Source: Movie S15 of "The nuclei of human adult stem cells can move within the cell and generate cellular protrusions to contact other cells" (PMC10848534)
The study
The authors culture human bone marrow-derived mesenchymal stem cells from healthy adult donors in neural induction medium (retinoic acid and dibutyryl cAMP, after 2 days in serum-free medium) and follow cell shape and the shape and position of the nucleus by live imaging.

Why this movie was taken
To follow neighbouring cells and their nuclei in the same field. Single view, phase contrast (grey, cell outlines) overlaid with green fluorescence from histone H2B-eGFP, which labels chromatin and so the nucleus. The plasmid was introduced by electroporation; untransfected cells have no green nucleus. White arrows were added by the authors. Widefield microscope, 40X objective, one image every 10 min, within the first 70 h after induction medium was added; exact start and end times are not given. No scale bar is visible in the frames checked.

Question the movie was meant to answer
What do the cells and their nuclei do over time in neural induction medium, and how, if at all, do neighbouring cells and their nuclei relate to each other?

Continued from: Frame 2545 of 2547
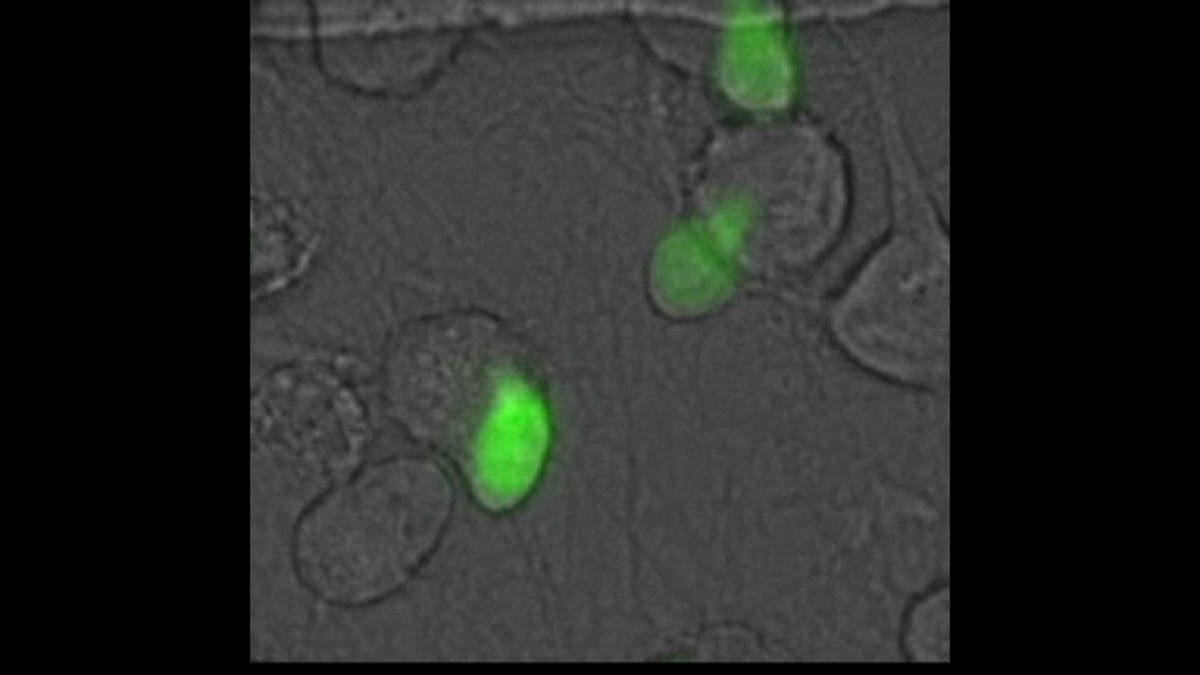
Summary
Cell shape and nuclear position are mechanically linked: cortical tension, adhesion and the cytoskeleton probably set both, though only chromatin is labelled here. The file holds about 340 distinct images, so at one image every 10 min it covers about 57 h. At frame 1 the mesenchymal cells lie thinly spread, with smooth oval interphase nuclei. By frame 403 (9 h) the bright cell retracts and its nucleus deforms; by 799 (18 h) it is almost round. It then cycles between contraction and partial relaxation, while its nucleus turns, folds or tips, squeezes out of the cell body and back, and shifts between poles (1129–1585). The arrowed neighbour contracts and bulges around frames 1585–1639, and its nucleus is two-lobed by 1705 (38 h). The two nuclei approach, abut by 1921, roll around each other until 1999 and part by 2245. They approach again by 2419 and separate by 2545. Unlabelled cells also round, bulge and relax. No cell visibly divides, and mature neurites are not shown.

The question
The movie answers partly. It shows clearly that cells in this medium contract and reshape repeatedly while their nuclei move, turn and become lobed (frames 403–799, 1129–1765, 2419–2545). Neighbours meet transiently: the arrowed nuclei abut for less than two hours in all, with one short gap (about 1906–1986), and are apart at 2245 and 2545. Their opposite turning could reflect mechanical coupling or independent torque. Lasting attraction, signalling or fusion is not shown, because membranes are unlabelled and overlap can resemble contact. In the study's 20 h movie without induction, the marked cells stay flat and the labelled nucleus stays oval, so rounding and nuclear deformation fit an effect of the medium. That shorter movie cannot show whether the later encounters exceed chance. A lobed nucleus also forms in another of the study's movies without a labelled neighbour alongside, so lobing needs no such pairing. Here the lobes never separate, so division is not shown.

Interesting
1. The bright nucleus repeatedly pivots with its tapered end beside granular cytoplasm (1765, 2419, 2545). This could mean a centrosomal tether. Confidence is moderate for the pivot, low for the tether. Label centrosomes and microtubules, then test nocodazole, dynein inhibition or LINC disruption.

2. The neighbour's nucleus keeps two joined lobes from 1705 to 2545, about 19 h, and at 2419 spans its rounded body and an outer bulge. A cortical constriction could hold this shape, which a still image might suggest is division. Earlier work on these cells described lobed nuclei joined by bridges without division or fusion (PMC9712539). Confidence is high for persistence, moderate for constriction. Image membrane, actin and lamin in 3D.

3. Does the nucleus make the bulge, or the bulge receive the nucleus? An unlabelled cell sends a bulge right around its edge in about 3 h (1456–1586), and earlier work credits moving nuclei with such protrusions (PMC9712539), yet the neighbour also raises bulges without H2B-eGFP. Label membrane and nucleus together in every cell; test blebbistatin and LINC disruption.

4. Both arrowed nuclei end with only about 35–40% of their projected areas at frame 1. Lost flattening seems likelier than lost volume, with moderate confidence. Confocal volumes and traction measurements would test this, with transfection-only controls for electroporation and illumination.

